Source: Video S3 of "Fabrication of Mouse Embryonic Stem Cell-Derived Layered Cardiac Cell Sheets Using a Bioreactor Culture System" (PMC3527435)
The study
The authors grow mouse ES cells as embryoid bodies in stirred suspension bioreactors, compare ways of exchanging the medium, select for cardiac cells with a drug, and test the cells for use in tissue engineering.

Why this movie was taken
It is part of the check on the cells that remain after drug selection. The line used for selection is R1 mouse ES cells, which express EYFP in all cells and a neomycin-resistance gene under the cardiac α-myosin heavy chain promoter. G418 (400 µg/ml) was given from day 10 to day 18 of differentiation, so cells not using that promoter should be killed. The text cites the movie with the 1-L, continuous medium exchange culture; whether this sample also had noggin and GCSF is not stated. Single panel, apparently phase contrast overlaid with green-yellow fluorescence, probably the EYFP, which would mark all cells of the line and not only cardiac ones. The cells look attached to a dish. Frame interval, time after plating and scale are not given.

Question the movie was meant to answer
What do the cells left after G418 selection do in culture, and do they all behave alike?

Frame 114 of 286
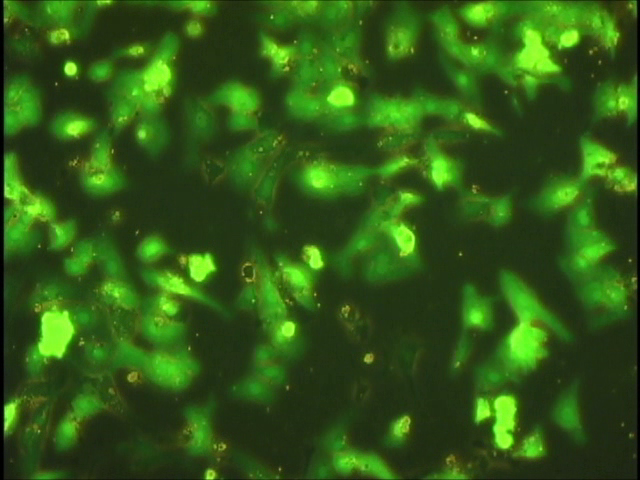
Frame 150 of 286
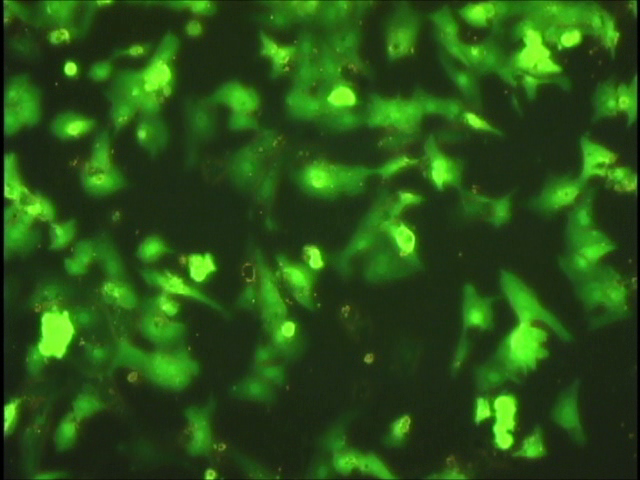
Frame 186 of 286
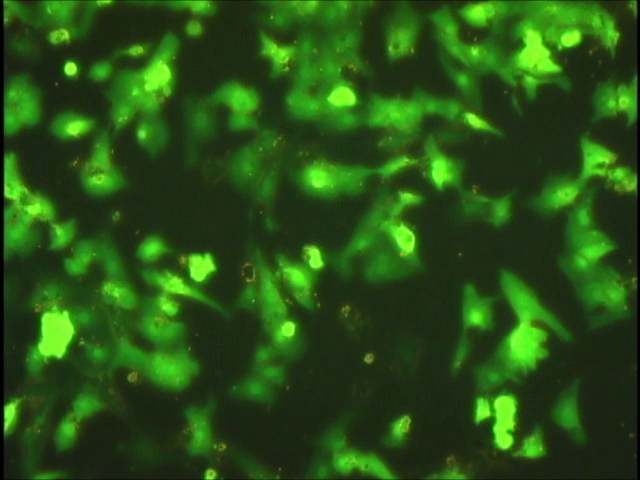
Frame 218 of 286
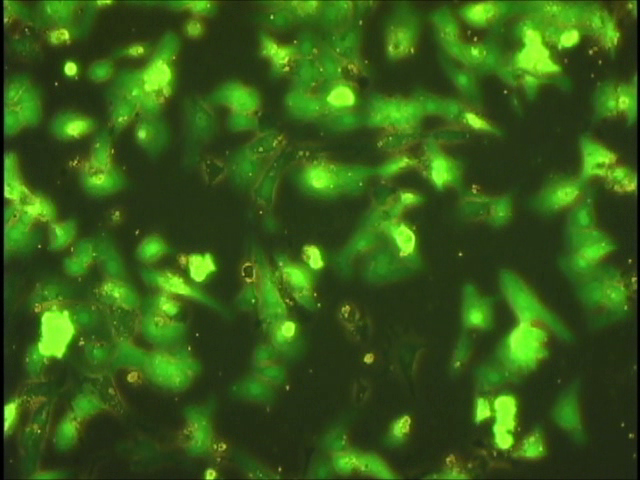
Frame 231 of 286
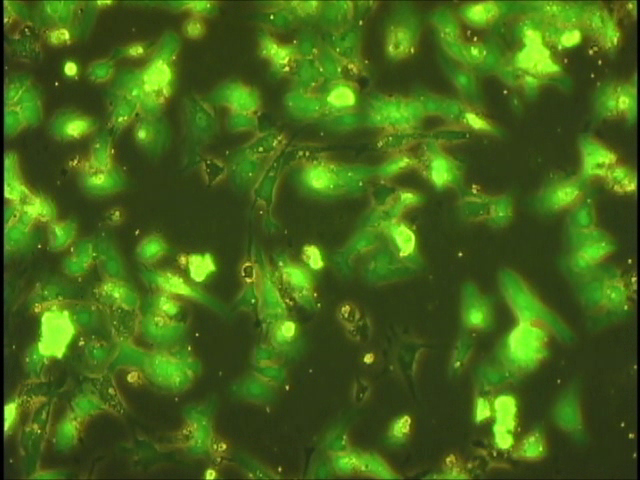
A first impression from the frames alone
Two separated cells pause and restart together while nearby groups keep beating. The tracked notes show both cells twitching almost to the frame about every eight frames, missing about two beats together from frame 149, and resuming together at 172 to 173. A shared pause is stronger evidence for one drive than matching rates, because two independent pacemakers would rarely stop and restart together. No complete cell path between them is visible. Established knowledge: gap-junction conduction through intervening cells could do this. Inference: a thin or weakly labelled link, a path outside the field, or mechanical pull could also carry the signal.

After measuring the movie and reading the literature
Two separated heart cells pause and restart together
In one movie, one pair of beating patches of stem-cell-derived heart cells about 170 pixels apart matched each other beat for beat and once stopped and restarted together, while ten other measured regions did not follow them; how the two are linked was not tested.

No test in this file can show how two heart-cell patches are linked: there is no voltage, calcium or connexin measurement, no cut link and no wider view. What can be shown is their timing, for one pair and one shared pause.

After drug selection the dish holds islands of beating cells with different rhythms. Patch A is a spread cell with two upper arms and a fibre on its left; patch B lies about 170 pixels to its right at the bottom edge. All 32 beats of A match the 32 beats of B. Both beat at frame 148.6-148.7, fall still, and beat again at 172.6-172.7. The usual interval is 8.3 frames, so two beats are missing. Outside the pause, successive beat lengths still rise and fall together (r = 0.97; none of 20,000 permutations). Neither A nor B correlates above 0.12 with ten other measured regions at zero lag, and other groups keep moving. No frames are repeated.

The pair is not unique in everything. Two left-hand regions share a rhythm just as closely (r = 0.90), and group F stops by itself for 28 frames, D skips once.

The best explanation is a shared electrical drive, about 75%. Both patches show inward motion of their own, and phase frames show an interrupted row of dark cells from A to the lower edge and again beside B. My first claim that these links are still was too strong. On re-test, the two links touching B move about 0.02 pixel with the beat, the two nearer A show no reliable motion, and free debris shows 0.017, which sets the floor; added motion was recovered in every patch. So strong contraction of the links is excluded within the picture, but mechanical influence is not, and I give it 12%. A driver below the frame also fits. Lag is under half a frame and unresolved. Whether a pacemaker lapsed or conduction failed is unknown.

The source paper says only that almost all remaining cells beat, and Figures 1, 4, 5, S1 and S3 contain no beat timing. Its layered sheet also pauses as a unit, which is expected of joined tissue.

The nearest paper, PMC3123623, shows myocytes synchronising through fibroblasts on a chip; PMC517946 shows one myocyte stopping before it falls into step. What is left is one example of an already matched, separated pair stopping together: real and cleanly measured, but ordinary in kind.

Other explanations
1. Mechanical pull or strain pacing: about 12%. For: two of four candidate link cells, both touching B, move 0.02 px with the beat; mechanical entrainment is published (PMC5797104, abstract only). Against: both patches contract internally, and the links nearer A move no more than free debris. A path below the frame is not excluded.
2. A third, out-of-field group driving both: a variant inside the 75%, perhaps 30-40 points of it. For: the chain and B run into the bottom edge. Against: nothing in this file, and nothing tests it.
3. Two independent pacemakers by chance: <1%. Against: interval r = 0.97 without the pause, 0 of 20,000 permutations. Caution: the pair was chosen because it matched, but 66 pairs is far too few to explain this.
4. Artefact (repeated frames, lamp, compression, stage): <1%. Against: no duplicates, other groups keep beating. The lamp minimum overlaps the pause, but both cells beat at near-equal brightness just before it.
5. Shared chemical or light cue: about 2%. Against: the other groups do not stop with them; D's single skip near the end of the pause is the only partial coincidence.
6. Other electrical contact, e.g. a thin direct process between A and B: about 10%. No such process is seen, none excluded.

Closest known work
NEAREST, opened: PMC3123623. Two cardiomyocytes joined by one or two fibroblasts on a chip synchronise; one cell stops, then restarts in step; synchrony can be lost and regained; delays 0.7-6 ms (one fibroblast), 11 ms (two). Same: separated myocytes sharing a rhythm through cells between them. Differs: designed network, patch-clamp proof, and a one-cell stop at the onset of coupling.
PMC517946, opened: two rat myocytes synchronise about 90 min after contact, after one stops; paired sets synchronise without stopping. Differs: direct contact, one-cell stop.
PMC8178324, keyword passages only: synchronised intervals in mouse primary and hES cardiomyocyte clusters; touching cells.
PMC4886689, not opened: electrotonic conduction across non-myocyte gaps in scar, partly connexin43.
PMC5797104, not opened: mechanical entrainment.
LEFT AS NEW: only one recorded example of an already synchronised, separated mouse ES-derived pair stopping and restarting together.

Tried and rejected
Repeated frames: none. Field-wide pause: other groups continue. Chance: permutation and shift tests. Leader/follower: rejected as unresolvable. "Links are completely still": withdrawn, since two links touching B move about 0.02 px and debris sets a floor of about 0.02 px. Pure drag: disfavoured by inward motion in both patches, not formally excluded. Background optical flow is noisy (0.17-0.37 px), so local rigid fits with shift nulls and added motion were used. Block clustering put A and B in one cluster, but its weak clusters mix noise. Seconds not given: the S2 timestamp belongs to another movie.

